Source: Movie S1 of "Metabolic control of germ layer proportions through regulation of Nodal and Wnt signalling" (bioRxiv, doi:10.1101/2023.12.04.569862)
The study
The authors use gastruloids, 3D aggregates of mouse embryonic stem cells that form cell types of the three germ layers, to ask what role glucose metabolism plays in early cell fate decisions. In other samples they block glycolysis with 2-deoxy-D-glucose (2-DG) between 24 and 48 hours post aggregation (hpa).

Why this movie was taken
It is the untreated control for comparison with a 2-DG-treated gastruloid (Movie S2). The cells are E14 T/Bra::GFP mouse embryonic stem cells, and the Wnt activator CHIR99021 is not added. GFP reports expression of Brachyury (T/Bra), a primitive streak and early mesoderm marker. One panel shows one gastruloid. The colour scale is not explained; the blue-to-magenta/red display is probably GFP intensity, possibly overlaid on transmitted light. The printed clock runs from 24:00 to 92:20 (hours:minutes, apparently hpa), about 10 min per frame over 411 frames. The length of the scale bar is not stated.

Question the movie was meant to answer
In an untreated gastruloid, when and where is T/Bra::GFP signal seen, and do the size and shape of the aggregate change over time?

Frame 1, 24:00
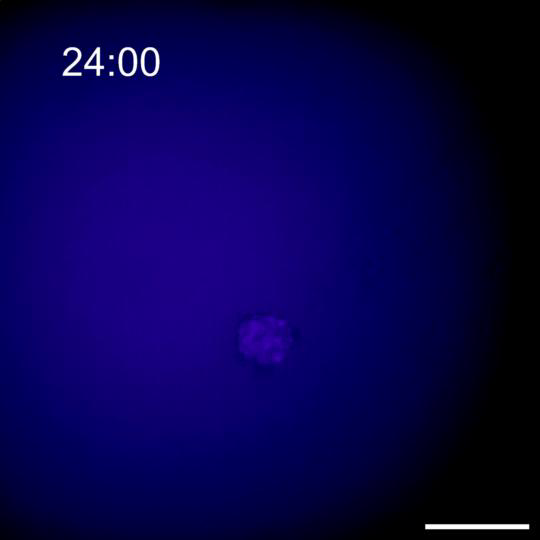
The mouse embryonic stem cells have already gathered into one small, compact gastruloid, held together in such aggregates largely by E-cadherin. Its lumpy outline suggests that cells at the surface are still rounded and not yet smoothed into a continuous sheet. In other gastruloid work, cells at this stage are leaving naive pluripotency for an epiblast-like state, which makes them able to respond to Wnt and Nodal. Those signals then switch on Brachyury, the transcription factor of primitive streak and early mesoderm, and the T-positive cells usually collect at one pole, giving an initially symmetric ball a posterior end.

CHIR99021 usually supplies a strong Wnt push. Without it, any T/Bra::GFP here must depend on signalling the cells generate themselves, so this control shows how far they get with glycolysis intact, for comparison with 2-DG treatment.

At 24:00 the aggregate has no clear T domain. It is only slightly brighter than the surrounding medium, and its faint patches mark no pole; with a glowing background, they could be autofluorescence or low reporter expression. The gastruloid is roughly round with no long axis, so neither mesodermal identity nor body-axis polarity is evident yet.

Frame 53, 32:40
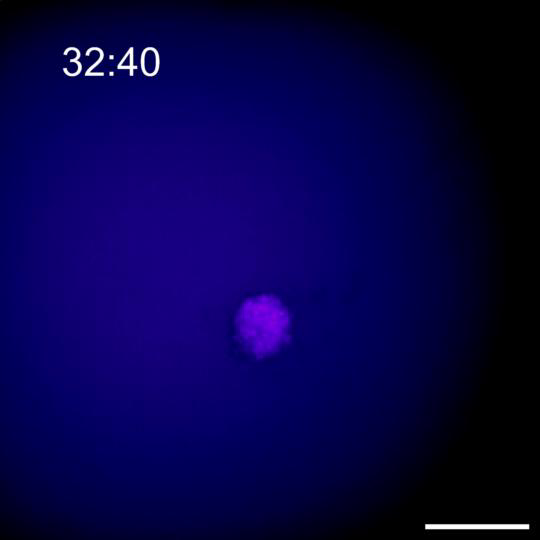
The cells are probably beginning to switch on T/Bra::GFP, with no added Wnt activator. The aggregate brightens steadily almost from the start, from about 1.4 times the surrounding medium at 24:00 to 1.7 times by 28:40 and 2.2 times by 32:40, while the medium slowly dims, so the gastruloid itself gains this signal. The 2-DG-treated aggregate hardly brightens over the same hours, so autofluorescence alone explains little of the rise, although that aggregate also grows less. The gradual rise fits stable GFP accumulating in cells as they respond to their own Wnt and Nodal. In other gastruloids without CHIR, blocking the Nodal receptor abolishes T/Bra::GFP (PMC5702072), though this movie does not show those signals.

The signal is spread through most of the aggregate, but one side becomes brighter from about 26:00–28:00 and keeps facing almost the same way through 32:40. It is not the side where the medium glows more, so uneven light does not explain it. A weak early bias on broad, patchy expression is known from other gastruloids at 24 h (PMC5702072); this is not yet a sharp pole.

The gastruloid also grows by a third or more in projected area, probably by proliferation, and stays only slightly oval.

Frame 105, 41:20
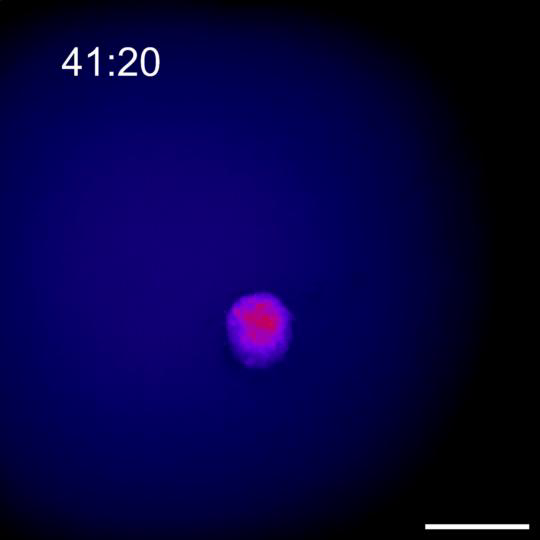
The gastruloid is amplifying the T/Bra bias it already had: cells in the brighter half raise the reporter much further above the medium. A strong patch is plain by about 35:30, then brightens and spreads while staying on the same side through 41:20, and the core's signal above the medium roughly doubles. Its steady off-centre position makes autofluorescence or tissue thickness alone an unlikely cause and strengthens the case for real T expression without CHIR.

The dimmer half rises too, so the brighter half stays about 1.4 to 1.7 times as strong above the medium, much as at 30:40. Symmetry was therefore broken earlier, and both halves are now increasing expression together. Positive feedback among Wnt, Nodal and Brachyury, known from primitive streak formation, could drive this, with T-high cells reinforcing their neighbours. Sorting of T-high cells could also contribute; single cells cannot be followed here. This remains a bias within broad expression, not a sharply confined posterior pole.

The projected area grows by about half, consistent with continued proliferation. The outline becomes smoother, probably as surface cells compact, but the gastruloid remains only slightly oval: molecular asymmetry precedes any clear elongation.

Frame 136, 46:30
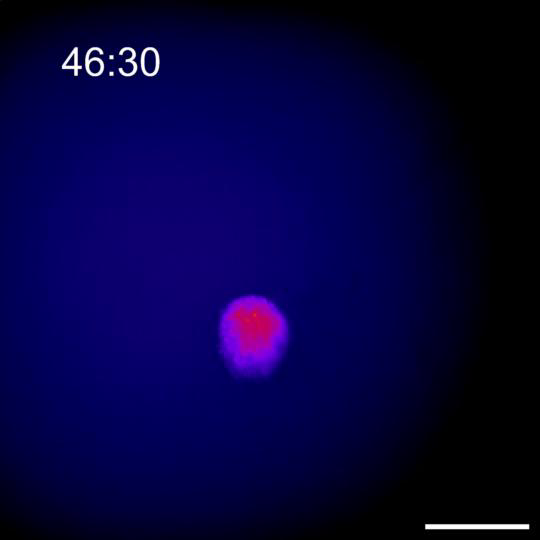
The gastruloid is holding and modestly strengthening the T/Bra asymmetry it set up earlier, rather than starting a new phase. The T-high cells stay in the same half throughout, even as the whole aggregate drifts, and their domain becomes slightly larger and more uniformly bright. The opposite end stays dim. This persistence for over five hours argues for a stable difference between cell populations, probably maintained by local Wnt/Nodal feedback, although long-lived GFP would also preserve an earlier pattern after transcription slowed.

T expression is still not confined to a tip: the strongest signal lies inward from the edge, where more cells overlap in depth, and intermediate signal grades toward the dim end. That end also looks blurred, so defocus may exaggerate the contrast.

The projected area grows by roughly a fifth, consistent with continued proliferation. The gastruloid remains a short oval, slightly narrower at the T-low end, so polarity still precedes clear axial elongation.

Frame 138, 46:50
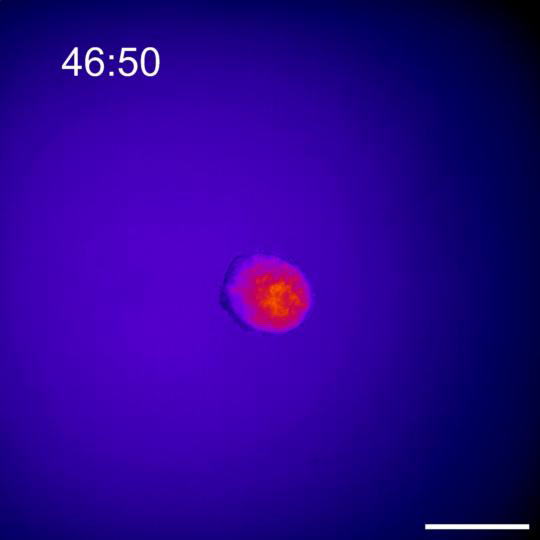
The gastruloid has been moved and turned, but there is no sign of a new burst of T expression. Medium and cells both dim slightly between 46:30 and 46:40, then both brighten abruptly by 46:50. Transcription, translation and GFP maturation are too slow to produce that jump, and they would not brighten the medium. Once the medium's glow is subtracted, the T-high core is essentially unchanged across the step, whereas longer exposure or stronger excitation would have scaled the GFP up as well. The 2-DG-treated sample's medium jumps at the same time. A medium exchange near the end of the 24–48 hpa treatment window, with fresh autofluorescent medium, therefore best explains both the glow and the displacement.

The polarity survives the disturbance. The T-high cells still lie off-centre, now facing a different way, while the opposite margin stays dim and is partly darker than the medium, as expected if cells with little GFP displace fluorescent fluid, though edge shadowing could contribute. The asymmetry therefore appears to travel with the tissue, making a fixed illumination effect less likely. The short oval shows no clear elongation.

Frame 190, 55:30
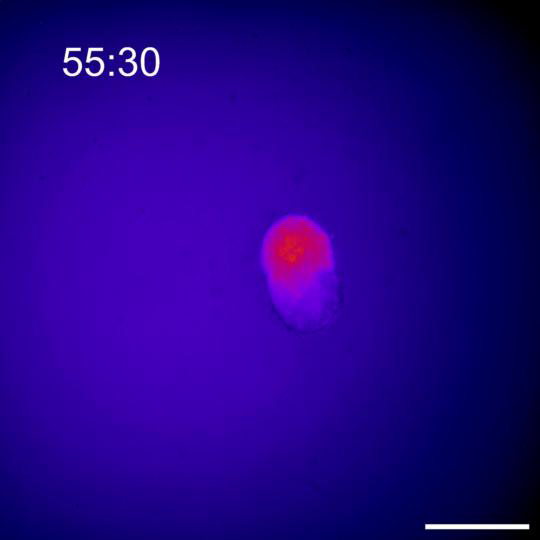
The gastruloid is becoming an elongated body with two distinct ends, the first clear axial elongation in this movie. Its length-to-width ratio rises from about 1.2 to 1.4 by 48:20 with almost no gain in projected area, then reaches about 1.6 by 52:40 and holds. By 55:30 it is about a third longer, hardly wider at all, and nearly 30% larger in area. Proliferation alone would enlarge it evenly, so cells are probably also rearranging along the axis, as in the convergent extension proposed for other gastruloids. The first step is quick and follows handling, so turning from a partly end-on view probably contributes; the later lengthening with added area is better evidence of growth along the axis.

T-high cells now fill one rounded end, presumably the posterior, and T-low tissue makes up nearly the other half. The T-high domain hardly expands; lengthening mainly exposes more T-low tissue. A slight notch near the boundary suggests the populations may be sorting, though T could also be shutting off in the T-low half. The core's signal above the medium falls by about a tenth by 48:20, then holds. The pole follows the tissue as it rotates, supporting a stable, self-organised axis without CHIR.

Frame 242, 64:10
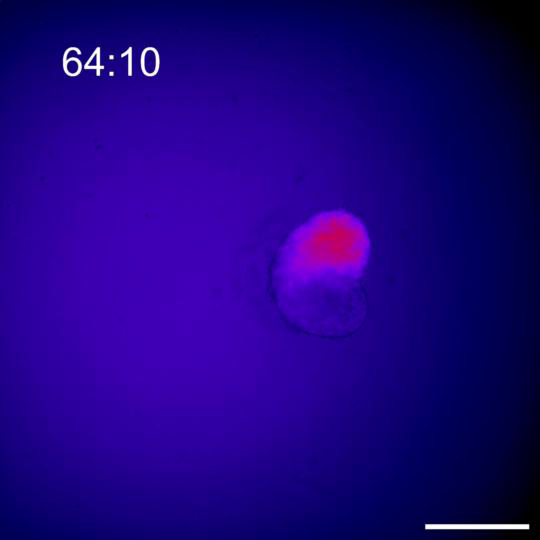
The gastruloid is sharpening its two-part pattern while the T-low tissue grows, rather than extending T expression. The T-high cells keep to one rounded end through every turn, and their domain stays nearly constant in size, so it becomes a smaller share of the body. Their brightest signal looks weaker after about 59:50, but this follows the cap drifting into a dimmer part of the field; allowing for that, the core's signal above the medium is steady. T-high cells are therefore either still making reporter or keeping stable GFP.

The T-low half enlarges and, by 64:10, is close to the medium in brightness. Its cells have probably shut T off as they leave the streak-like state, with division diluting leftover GFP; thinner tissue or a changed viewing angle could also dim it.

Elongation does not continue steadily: the body stays about 1.6 times longer than wide until about 60:00, then broadens and bends, to about 1.3 by 64:10. By then a notch on one flank lies where the T-high and T-low tissues meet. Differential adhesion between the two populations, or uneven growth, could produce this, but rotation may have exposed an existing curve. Projected area rises by more than a third, consistent with continued proliferation.

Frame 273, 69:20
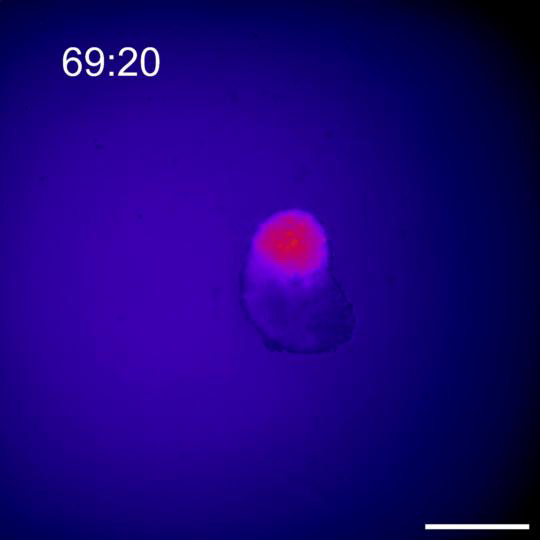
The gastruloid is gathering its T-high cells into a compact, rounded cap at the presumed posterior, while the T-low tissue becomes the larger, wider part of the body. The intermediate-signal shoulder along one flank shrinks to a narrow collar. This sharper boundary could come from sorting of T-high cells or from T shutting off in their neighbours, with leftover GFP diluted by division.

The cap's core looks brighter from about 66:40 to 68:30 because the cap moves into a better-lit part of the field; allowing for that, its signal above the medium does not rise. The T-high cells are maintaining their reporter, by continued expression or by slow loss of stable GFP. The T-low bulge, near the medium's brightness at 64:10, is darker than it by 69:20, as expected if cells there lose GFP while the tissue thickens.

The notch opens into a sloping flank between 65:50 and 66:40, fast enough to suggest that turning contributed. The T-low end still bulges to that side, so the body remains lopsided. The body lengthens modestly and its projected area rises by about a quarter, consistent with growth but partly dependent on viewing angle.

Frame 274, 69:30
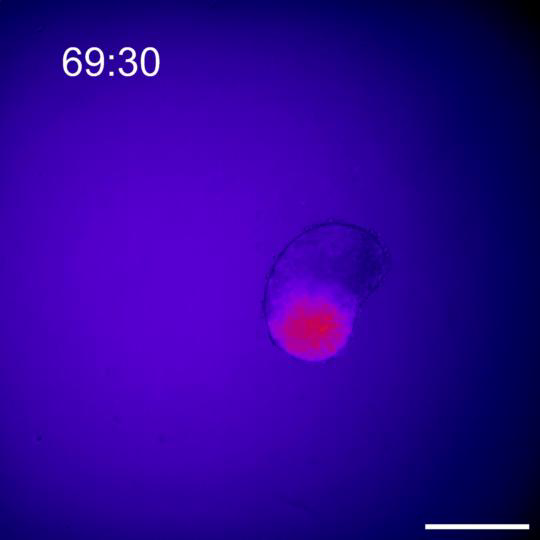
The gastruloid has been turned over, and its T pattern has not changed in any way that ten minutes of biology could explain. As at 46:50, the medium brightens abruptly while the aggregate jumps to a new orientation, and the 2-DG-treated sample's medium jumps at the same time, so a second medium exchange is probable. With the medium's glow subtracted, the T-high core is essentially unchanged across the step.

The T-high cells still form one rounded end and the T-low tissue still bulges to one side, but the body now looks like its near mirror image. Simple in-plane rotation would not produce that, so the opposite face is probably in view. Both the polarity and the lopsided bend therefore belong to the tissue itself, and survive handling.

From this face the T-high domain grades more softly into its neighbours and the flank notch is deeper. The sharp cap boundary at 69:20 was therefore probably partly a matter of viewing angle. Most T-low cells are darker than the medium, consistent with little remaining GFP.

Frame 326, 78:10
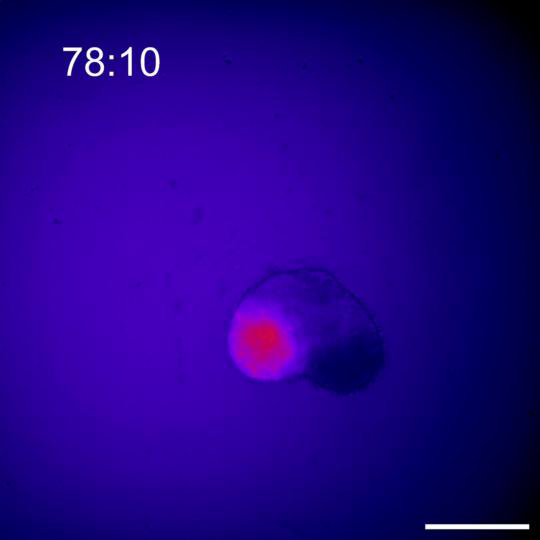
The gastruloid keeps its T-high pole while the T-low tissue becomes less uniform. The lobe farthest along the bend, already darker than the medium at 69:30, darkens steadily from about 0.8 to about 0.5 of the local medium by 78:10, leaving a paler zone between it and the T-high cap. It stays dark after the body turns by about sixty degrees between 75:20 and 76:40, so uneven illumination does not explain it. Those cells have probably lost leftover GFP and packed more thickly or densely, blocking the medium's glow. The 2-DG-treated aggregate, which shows almost no T signal, darkens to a similar degree over the same hours, so thickening GFP-free tissue is enough; pigment-like debris from dying cells is possible but not required. This need not mean a new fate, which T/Bra::GFP cannot identify.

The T-high cells remain a compact cap, which looks smaller after the turn. The core appears to fade by 75:20 and recover from 76:40, but this follows its movement through dimmer and brighter light; allowing for that, it holds its signal, with no evidence of renewed expression. Projected area rises by roughly a fifth. The body stays bent around the notch, suggesting uneven growth or tissue sorting rather than further straight elongation.

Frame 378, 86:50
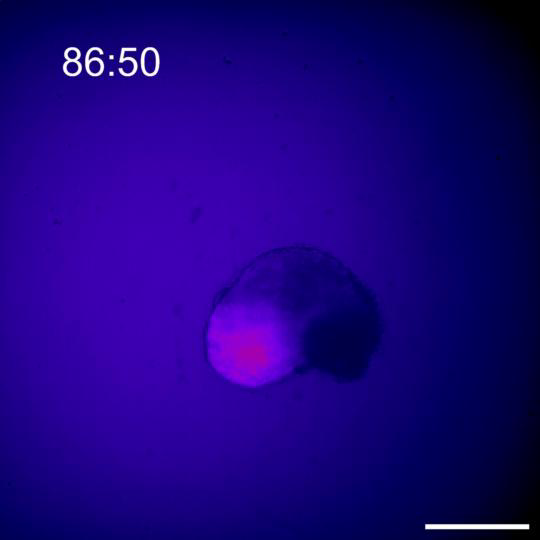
The T-high cells are losing T/Bra::GFP signal while keeping their place at the presumed posterior, but not at one steady rate. The cap's core drops by about a sixth between 78:10 and 78:50, as the body turns and the cap looks broader; that is too fast for GFP dilution and is probably a change of view. The core then holds until about 82:50 and falls by another quarter by 86:50. This slower decline remains after allowing for the cap's position in uneven light, and the medium dims only slightly.

The summed signal of the T-positive region also falls by about a quarter after 82:50 while that region stays nearly the same size. Spreading, or dilution by division alone, would preserve the total, so the cells are probably making less T while existing GFP breaks down; bleaching, turning or thicker tissue absorbing light could contribute.

The projected area rises by roughly 30%, with T-low tissue still the larger part. The far lobe darkens further and enlarges, with a ragged margin that could include loosely attached or dying cells. The flank notch becomes shallow by 82:30 and deeper again by 86:50, probably partly through turning. The body remains bent and broad, so growth continues without renewed straight elongation.

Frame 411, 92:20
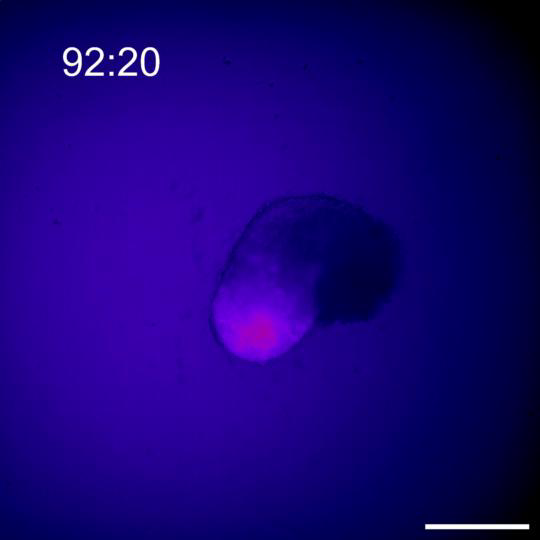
The gastruloid is extending its T-high end as a blunt, tapered outgrowth, while T/Bra::GFP-positive cells still mark the presumed posterior tip. From about 88:40 the outer flank straightens, tissue with graded signal lengthens between the tip and the T-low body, and the whole body becomes about a tenth longer. Continued proliferation and local cell rearrangement could drive this, with T falling in cells left behind the tip, as in posterior extension of other gastruloids. However, the lobe also shifts relative to the cap, so turning or partial unbending could contribute.

The cap's core roughly holds its signal above the medium, but the T-positive region around it shrinks and its summed signal falls by about a fifth. Reporter loss therefore continues at the borders of the domain rather than at its centre, narrowing T to the tip.

The dark lobe covers more of the T-low half, probably through thickening, turning or both, and its ragged margin persists. Projected area rises by about a sixth. At the end, this CHIR-free control keeps one T-positive pole on an enlarged, bent, asymmetric body.

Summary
Gastruloid cells signal to one another, probably through Wnt and Nodal feedback, and so can form a posterior pole without added CHIR. At 24:00 this aggregate is small and roughly round, with no clear T domain. Its cells brighten almost from the start, consistent with T/Bra::GFP coming on, and from about 26:00–28:00 one side is persistently brighter, so molecular asymmetry comes long before clear elongation. Both halves then gain signal together until about 46:30. Lengthening is clearest between 46:50 and 55:30, probably through growth plus cell rearrangement, with some turning. T-high cells then occupy one end while T-low tissue enlarges and loses signal, and by 64:10 the body is bent around a flank notch. The pole survives two probable medium exchanges (46:50, 69:30), so it belongs to the tissue. From about 69:00 the far T-low lobe darkens. The T-high core is nearly steady from about 50:00 to 69:20 and only slightly lower to 78:10, weakens mainly by 86:50, then holds while the T-positive region around it shrinks and that end tapers by 92:20. Wnt, Nodal, cell movements and division were not imaged directly.

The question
The movie answers this clearly for pole and shape, and fairly well for timing and relative level. Signal rises through most of the aggregate from about 24:00 onward, favours one half from about 26:00–28:00 (plain by 35:30), fills one end by 55:30 and remains there as a smaller region at 92:20. Above the medium's glow, the summed T signal is highest at about 46:30–55:30 and falls by more than half by 92:20. The aggregate changes from a small ball (24:00) to a short oval (46:30), an elongated body (55:30), then a bent two-part body (64:10, 69:30), with projected area growing roughly eleven- to thirteenfold by 92:20. The two brightness jumps come from the medium, not the cells: the core's signal above the medium is unchanged across both, and the 2-DG-treated sample's medium jumps at the same times. Turning and faint early signal still blur exact onset and late levels. One control gastruloid cannot show variability, and other gastruloids without CHIR vary in T level and polarisation (PMC5702072); alone, it cannot show the effect of blocking glycolysis.

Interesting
1. The T-low tissue accounts for the late enlargement, while the T-high domain shrinks in share and, after about 55:30, in absolute area. T-high cells may leave that state and join the T-low tissue, or T-low cells may divide faster. I am confident of the proportions, unsure of the cause. Photoconverting T-high cells, with EdU labelling, would separate these.

2. The lobe farthest along the bend darkens from about 69:00 and develops a ragged margin. The nearly T-free 2-DG-treated aggregate darkens similarly, so thick tissue without GFP is the simplest reading, though accumulating dead cells remain possible. The darkening is clear; its meaning is uncertain. Sectioning with cleaved caspase-3 and germ-layer markers would test this.

3. The notch lies near the T-high/T-low boundary and reappears after turning, suggesting a mechanical difference between the populations. I am moderately confident that it is real, less so of its cause. Light-sheet imaging with E- and N-cadherin staining, then perturbing adhesion or contractility, would distinguish sorting from uneven growth.

